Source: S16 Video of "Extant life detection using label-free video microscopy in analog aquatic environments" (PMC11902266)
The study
The authors take a field digital holographic microscope to extreme watery and icy sites and ask whether motion, shape and optical properties can serve as signs of life, without labels. Active motion must be told apart from Brownian motion, fluid flow and sinking or floating.

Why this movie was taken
It is an in situ recording from the midstream site in the Mt. St. Helens crater, Washington, where hot spring water mixes with glacier discharge in pools at 30-37 ºC. The sample is from a thick green benthic mat, which the paper calls photosynthetic and cyanobacterial; recordings were made at about 20 ºC air temperature. No dye is used. The grey image is reconstructed from holograms taken with 405 nm light, probably as amplitude (not stated); in amplitude images chlorophyll-containing cells look dark. The sample chamber is 1 mm deep. Single panel, scale bar 50 µm. The printed number runs from 0 to 55 and appears to be a frame count; the camera records at up to 15 frames per second, but the real interval is not stated.

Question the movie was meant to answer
What is present in and around the mat, and does anything move in a way that passive motion cannot explain?

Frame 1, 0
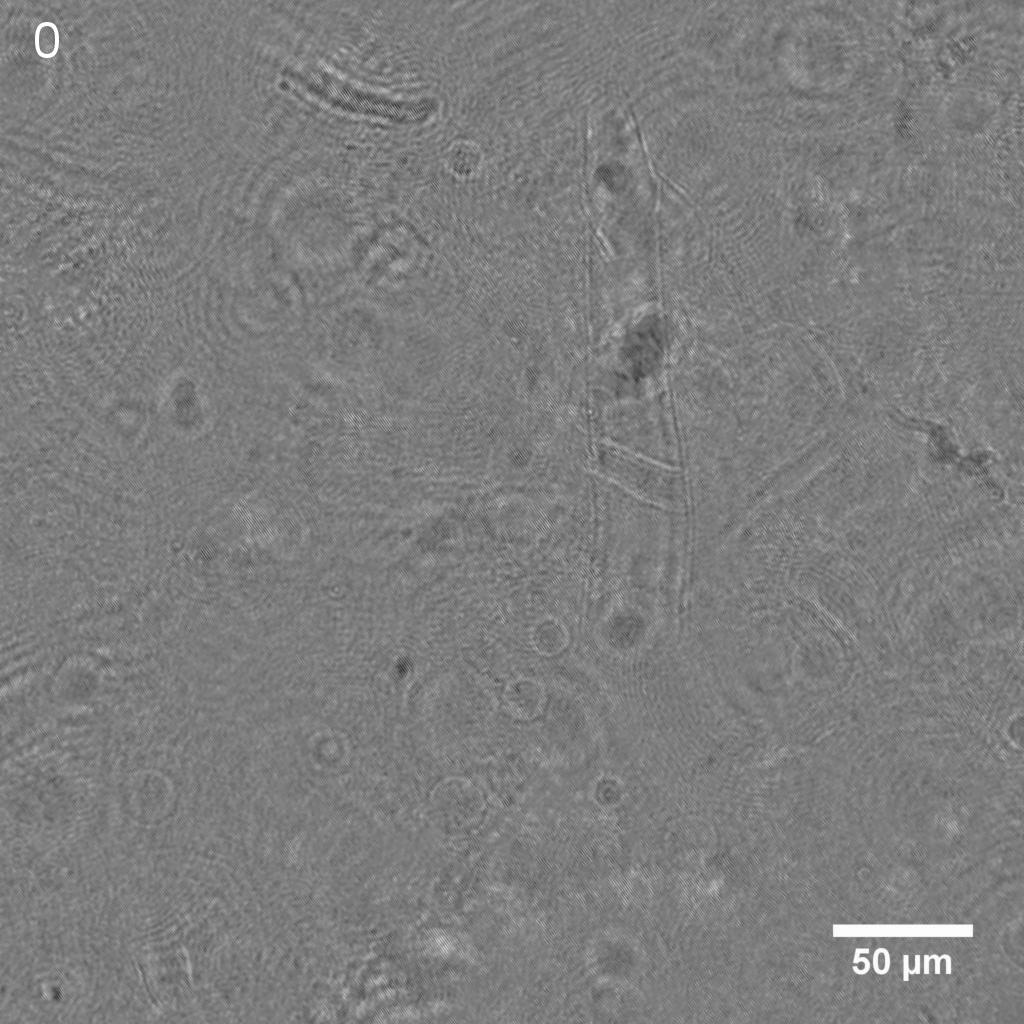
This is a fragment of a photosynthetic mat: a community in which, in mats generally, cyanobacterial filaments and their secreted polymers form a scaffold holding algae, heterotrophic bacteria, grazers and mineral grains. Phototrophs harvest light and fix carbon, and the other residents live on what they release. Many members move: trichomes can glide along surfaces, and flagellated cells swim through the pores and surrounding water.

The largest structure is a walled tube about 25 µm wide at its narrow upper end, just over 30 µm lower down and nearly 190 µm long, mostly transparent. Two oblique parallel lines cross it, either cross-walls or the edges of a thin rod lying across. It is probably a largely emptied algal filament or sheath, though a plant or moss fragment is possible. Dark bodies up to roughly 20 µm lie within its outline; they could be shrunken pigmented contents or cells that have settled in or on it. A curved, dark rod about 55 µm long lies apart from it, consistent with a short cyanobacterial trichome or a diatom seen side-on. Smaller rounded bodies may be single cells or grains; wide faint rings are bodies at other depths, so they count as residents too.

Form suggests biology here, but one frame shows no motion. The test is whether any body moves independently of its neighbours, since flow would carry nearby free particles together, settling would give steady drift, and Brownian motion would barely shift objects this large.

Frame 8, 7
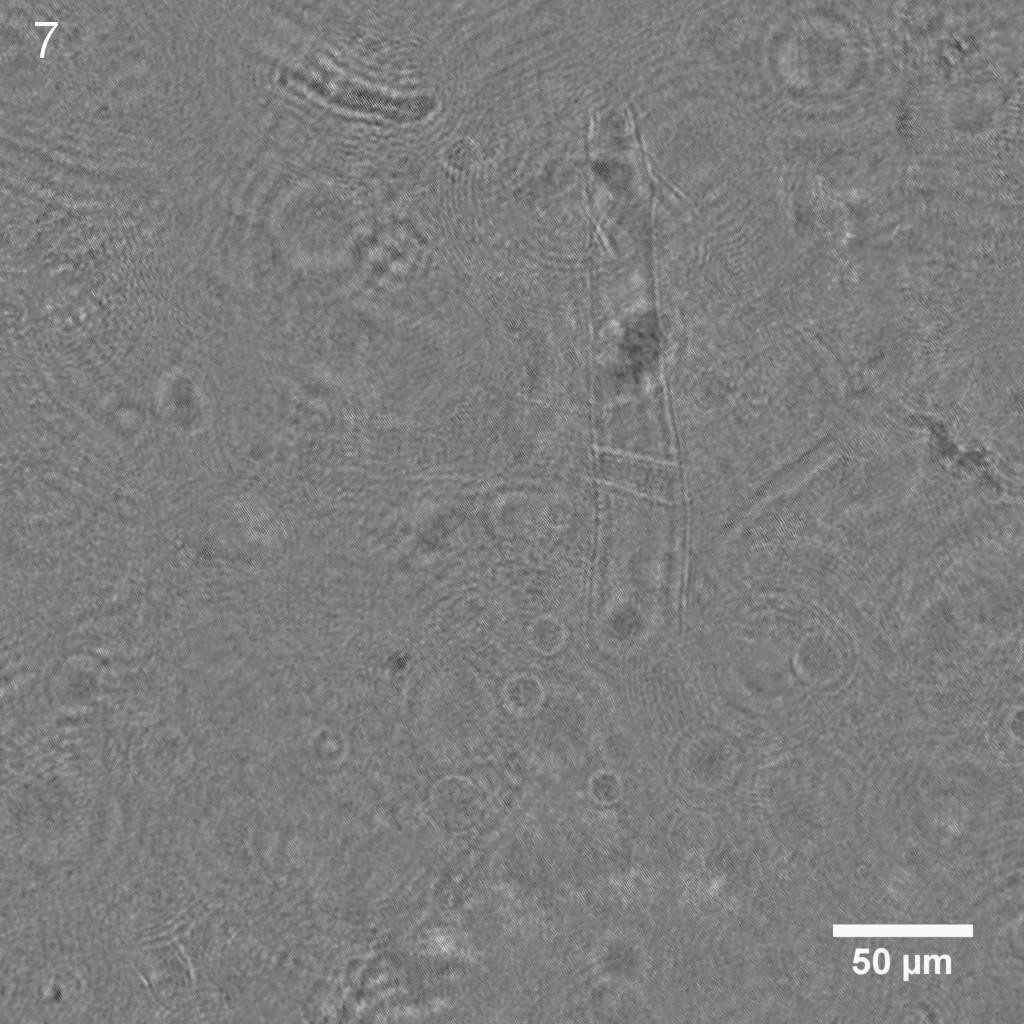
Several cells are already swimming through the water around the mat fragment, in different directions, while the fragment itself only drifts and turns. They lie at other depths and appear as rings or soft dark discs. The fastest comes down the far side of the tube and passes beyond its lower end, covering about 80 µm over the interval. In the open water on the curved rod's side, one ringed body travels about 50 µm away from the rod's end of the field, while another moves about 25 µm and a third about 15 µm toward it. A single current could not send them opposite ways at such different speeds, so flagellated algae or other protists are likely, though no flagella are resolved.

The mat material makes the contrast. Small sharp bodies shift only about 1-2 µm in a common direction, as weak drift predicts. The tube's upper part looks narrower and the two lines across it swing closer to perpendicular, so the tube is probably turning about its length. Its dark bodies travel with it as contents or attached cells would. The curved dark rod barely moves and shows no clear gliding.

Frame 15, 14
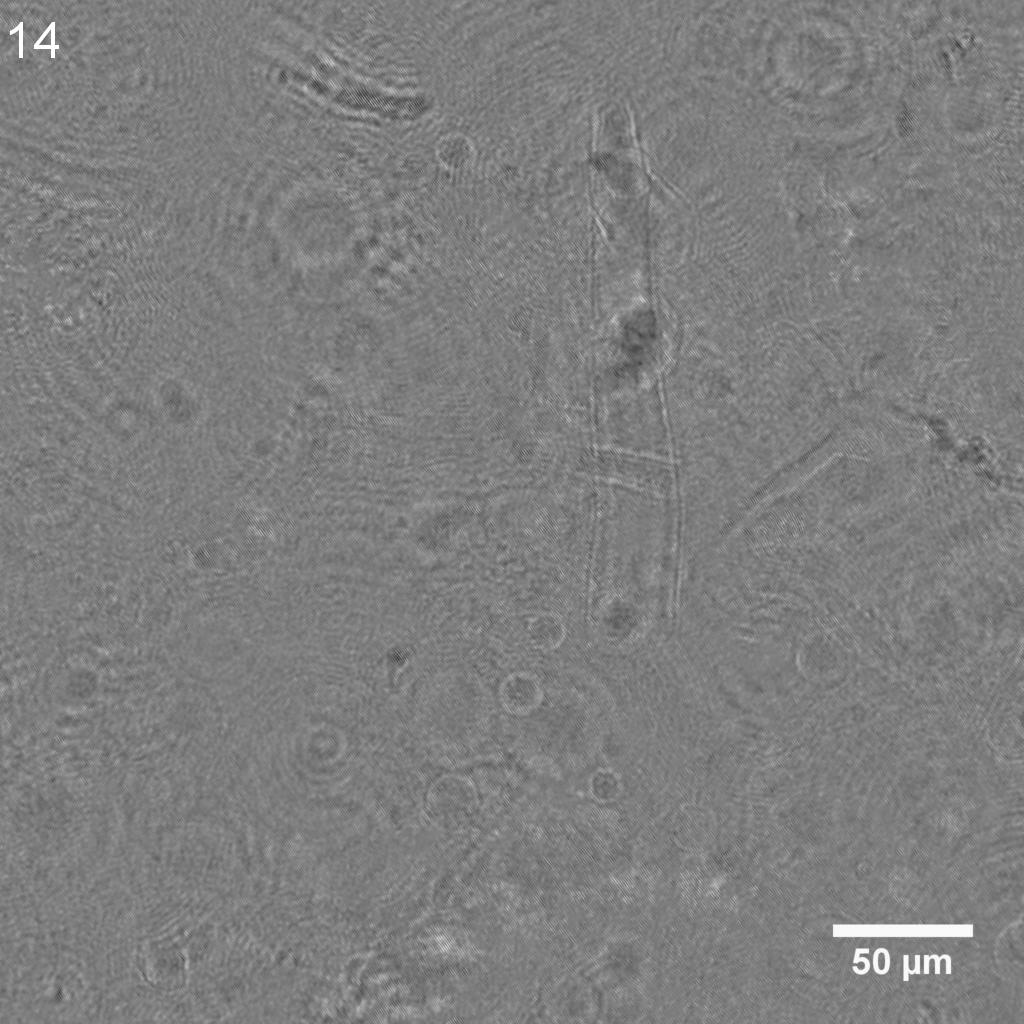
The swimming continues, and two cells now pass each other going opposite ways in the open water beside the mat fragment. One travels about 57 µm away from the curved rod's end of the field and the other about 39 µm toward it, with rings of similar size, so neither a shared current nor settling explains both. The fastest swimmer keeps its course from beyond the tube's lower end and leaves the field at 14, about 97 µm further on. Its long, nearly straight run is what flagellar propulsion gives and Brownian motion could not. Another cell has entered past the tube's narrow upper end and comes about 50 µm closer to the tube.

The residents of the fragment stay passive. The tube narrows a little more, while the oblique band reaches its nearest to perpendicular and holds close to it. The dark bodies travel with the tube, which supports their being contents or attached cells. The curved dark rod shifts about 2-3 µm, and the small sharp bodies 2 µm or less, in broadly the same direction. Weak flow that varies with depth could explain those unequal steps, and the rod's shift is no clear sign of gliding.

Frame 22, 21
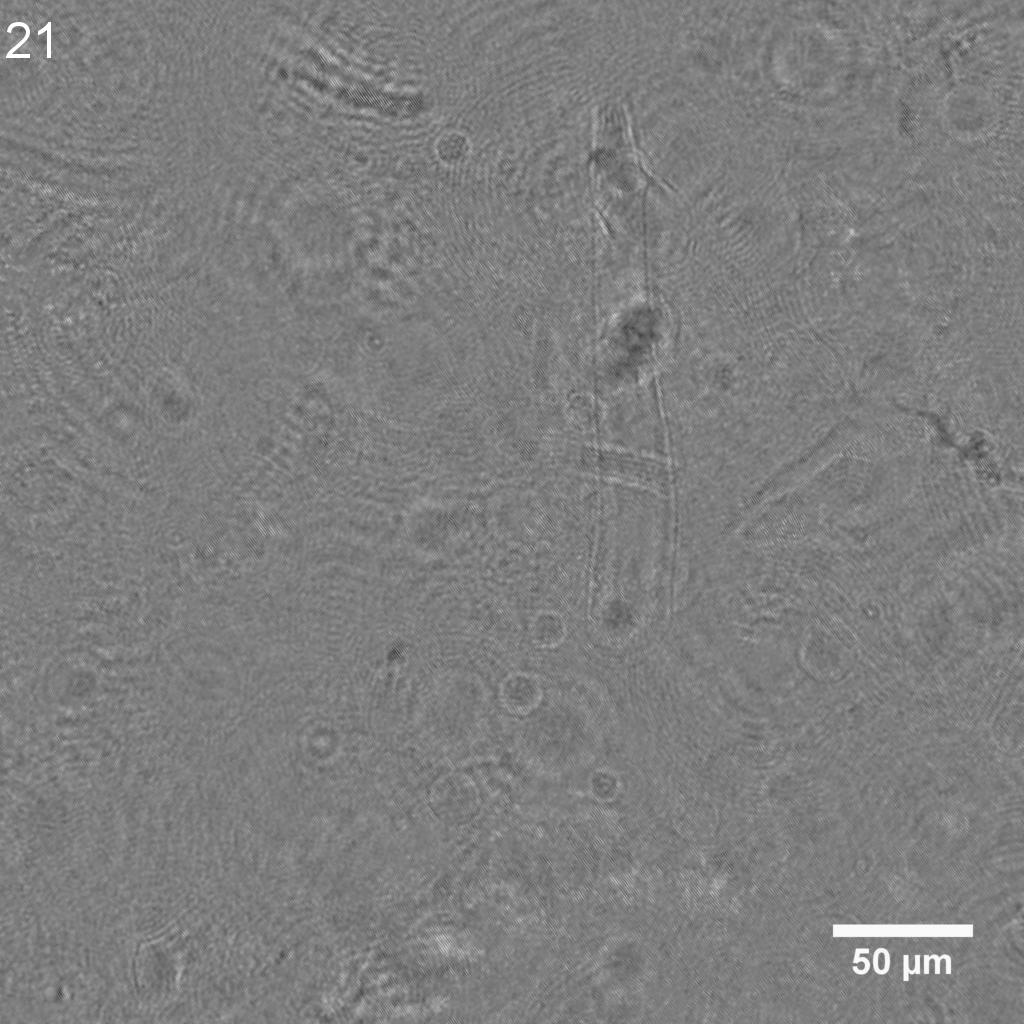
Cells keep swimming around the mat fragment, each on its own course. The one that entered beyond the tube's narrow end comes another 53 µm toward the tube. A smaller body on the far side of the tube's lower half approaches it by nearly 50 µm, and in the open water the two cells that passed each other go on separating. Each keeps its heading over the interval, so these are directed runs; typical steps range from about 2 to 7 µm per frame, as expected of a mixed set of swimmers.

The fragment changes little. The tube narrows slightly and its dark bodies keep their places, except the small one near the narrow end, which now lies against the side wall, as a body on a slowly turning surface would. The curved dark rod and its round neighbour each move only about 2 µm, and several round bodies below the tube hardly move. The rod shows no distinct gliding.

Against the tube's side wall, just above the oblique band, a round body about 10 µm across becomes clear without travelling sideways. It is probably a cell or grain coming into the reconstructed depth, possibly attached to the wall, and its stillness contrasts with the swimmers.

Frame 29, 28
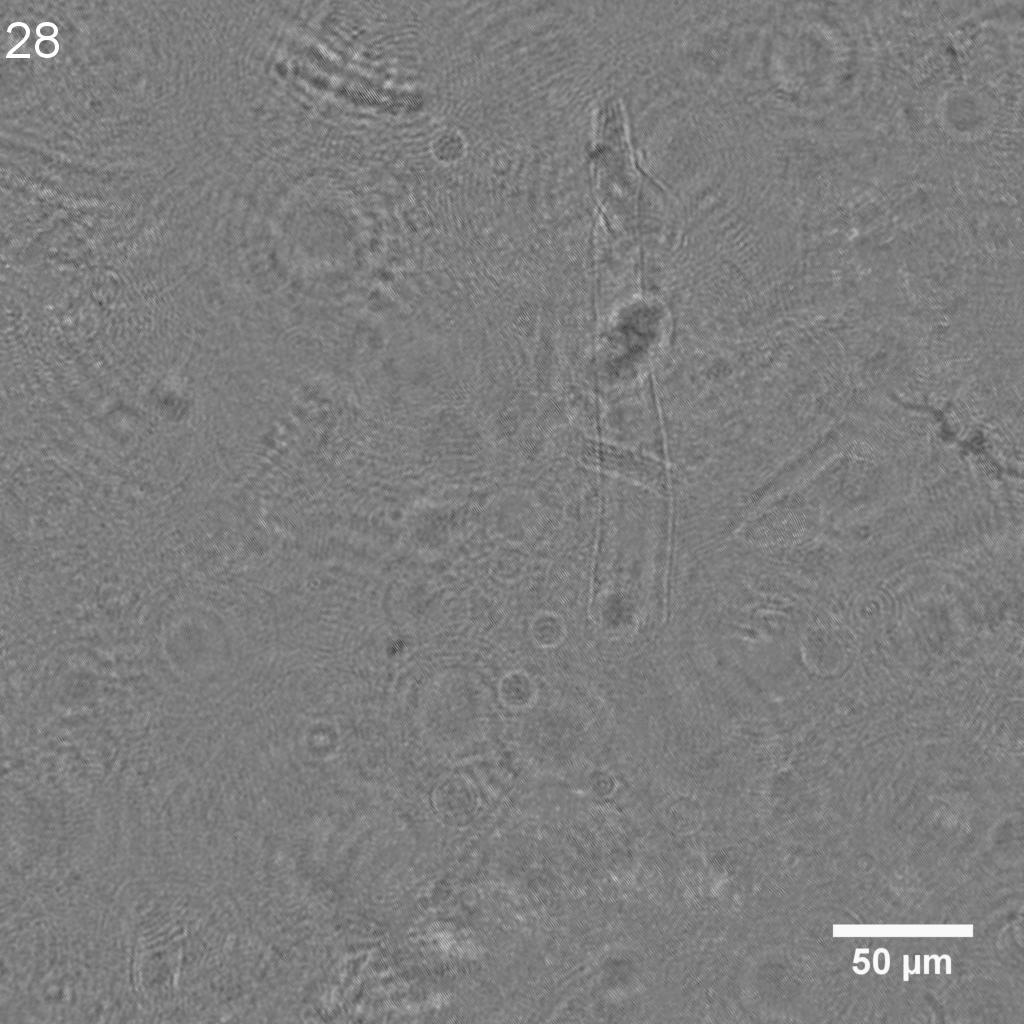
A swimming cell reaches the tube while another starts a fast run toward it from the opposite end of the field. The first, followed since it entered past the narrow end, arrives at the tube's side wall by 27 and lies over its outline at 28. The second covers nearly 100 µm, on a heading almost the reverse of the fast cell that left earlier along the same water. Such opposed runs through the same region argue for self-propulsion rather than a steady current. All the swimmers jump by about three of their usual steps between 27 and 28, and the tube jumps too, so recorded frames are probably missing there and this is no burst of speed.

The tube goes on narrowing, its upper part to about 18 µm, but the band across it swings back toward oblique. Because the tube keeps turning one way while the band reverses, the band is probably a separate rod resting across it. The large dark body keeps its place while its lobed outline sharpens, suggesting clumped pigmented contents or a cell cluster, though a mineral aggregate would also look dark.

The round body beside the wall fades without travelling. Round bodies below the tube shift 1-2 µm in shared drift, and the curved rod shows no gliding.

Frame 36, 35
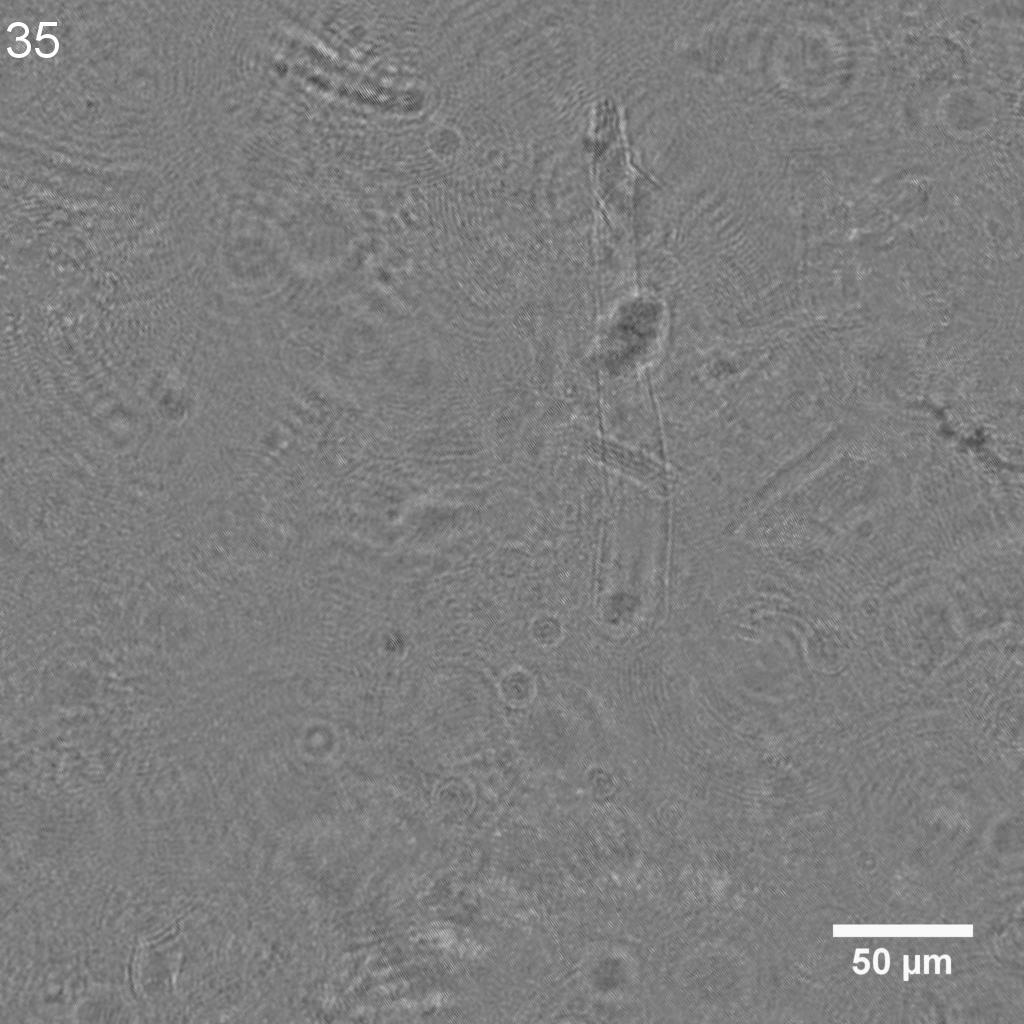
A swimming cell passes straight across the tube's outline, between its upper and its large dark body, without slowing or changing course. It leaves on the other side having covered about 53 µm, so it is swimming above or below the tube at another depth and is not held by the mat. On the far side the fast swimmer continues for about 100 µm, and a smaller cell curves about 35 µm up beside the tube. At 33 to 35 this small cell passes over a faint, stationary body, which for that moment looks like a sharp dark spot. In the open water another swimmer gradually bends its path, as steering or a helical swimming path could do.

The fragment stays passive. The upper tube narrows by about 2 µm while the oblique band tilts further from perpendicular, so the two continue to move differently. The large dark body stays in place and looks more compact, as a clump of contents or attached cells would from a new angle. Round bodies below the tube move 2 µm or less, and the curved rod barely moves while its round neighbour blurs. A kinked, dark strand on the far side largely keeps its shape; it could be a microbial filament or polymer carrying grains.

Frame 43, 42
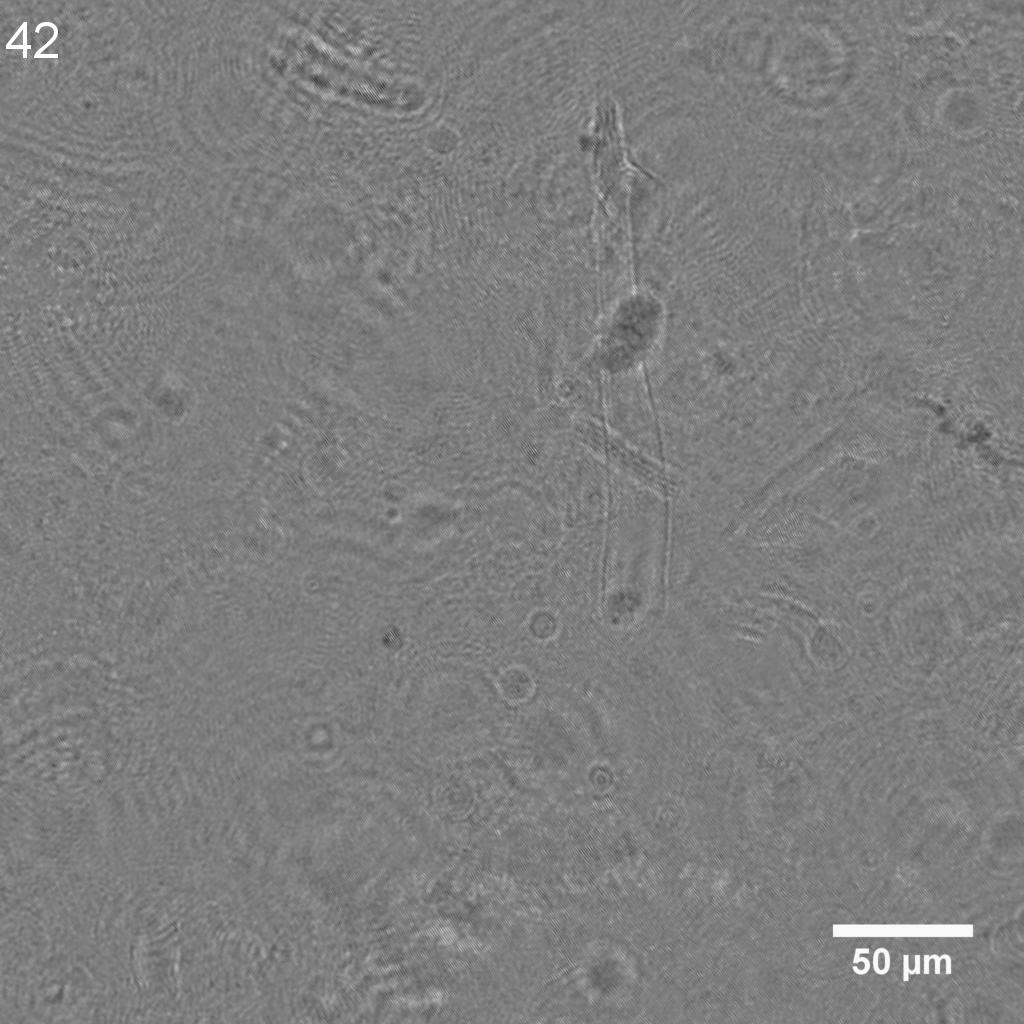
The swimmers keep moving on separate paths while the mat fragment turns as one piece. The fast cell on the far side runs about another 100 µm and nears the edge of the field. The cell that crossed the tube now turns toward the curved rod's end, and another crosses the far end of the field sideways by about 54 µm. The small swimmer beside the tube has shrunk to a dark spot about 4 µm wide and turns back along the tube. Turns by individual cells, none shared with neighbours, are what steering gives and drift does not.

The tube's lower part narrows by about 2 µm and the large dark body stays in place, its outline becoming a smoother oval. Near the narrow upper end, a small dark body projects past the side wall, so it is probably attached on or near the outer surface. The oblique band grows steeper and reaches well beyond one side wall, which supports a thin rod or filament lying across the tube.

A ringed body beside the tube stays in place while its sharpness changes. Round bodies below shift 2 µm or less, continuing the shared drift. Farther out, a round body beside a curved line becomes clearer. It could be a stalked cell, but the two may merely overlap, and no contraction is visible.

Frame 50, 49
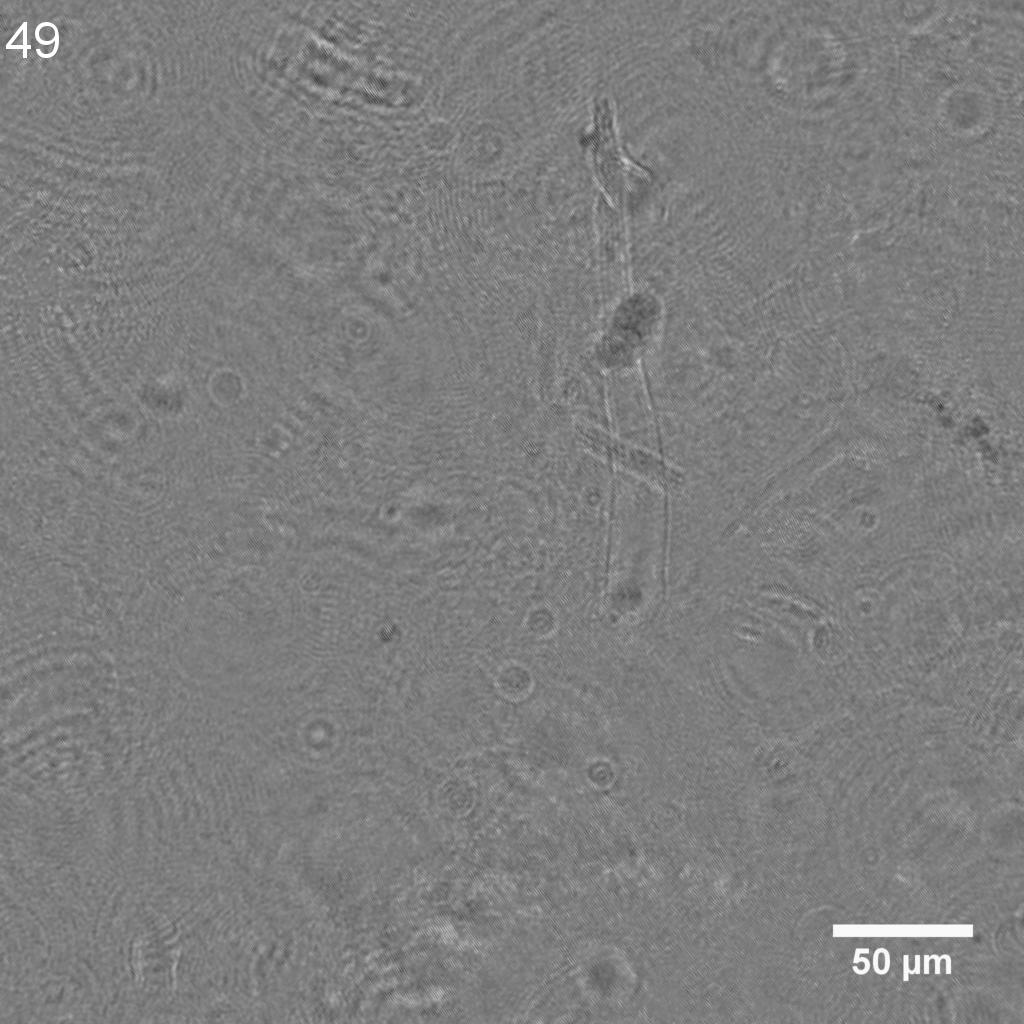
One of the swimming cells now comes close to the reconstructed depth and becomes easy to see. It is the cell that has curved through the open water, and it travels nearly 50 µm over this interval, away from the tube and toward the curved rod's end of the field. It fades out for two frames at 45 and 46 and reappears ahead on the same line; over the last three frames it covers about 10 µm as its ring shrinks. Round bodies below the tube shift only 1-2 µm over the whole interval.

Another cell changes behaviour. It had crept away at about 2 µm per frame, and now it turns and heads toward the tube's side, covering about 40 µm and reaching steps of about 8 µm. Neighbouring swimmers show no matching turn, so this is probably its own turn, though the trigger is not visible. The fast swimmer on the far side leaves the field by about 46. A small ringed body that appears at 49 shows no travel yet.

The tube keeps turning passively: its lower dark body comes about 2-3 µm closer to the large one, as tilting would produce. The oblique band swings back toward perpendicular and now projects past both side walls, as a separate rod or filament lying across the tube would.

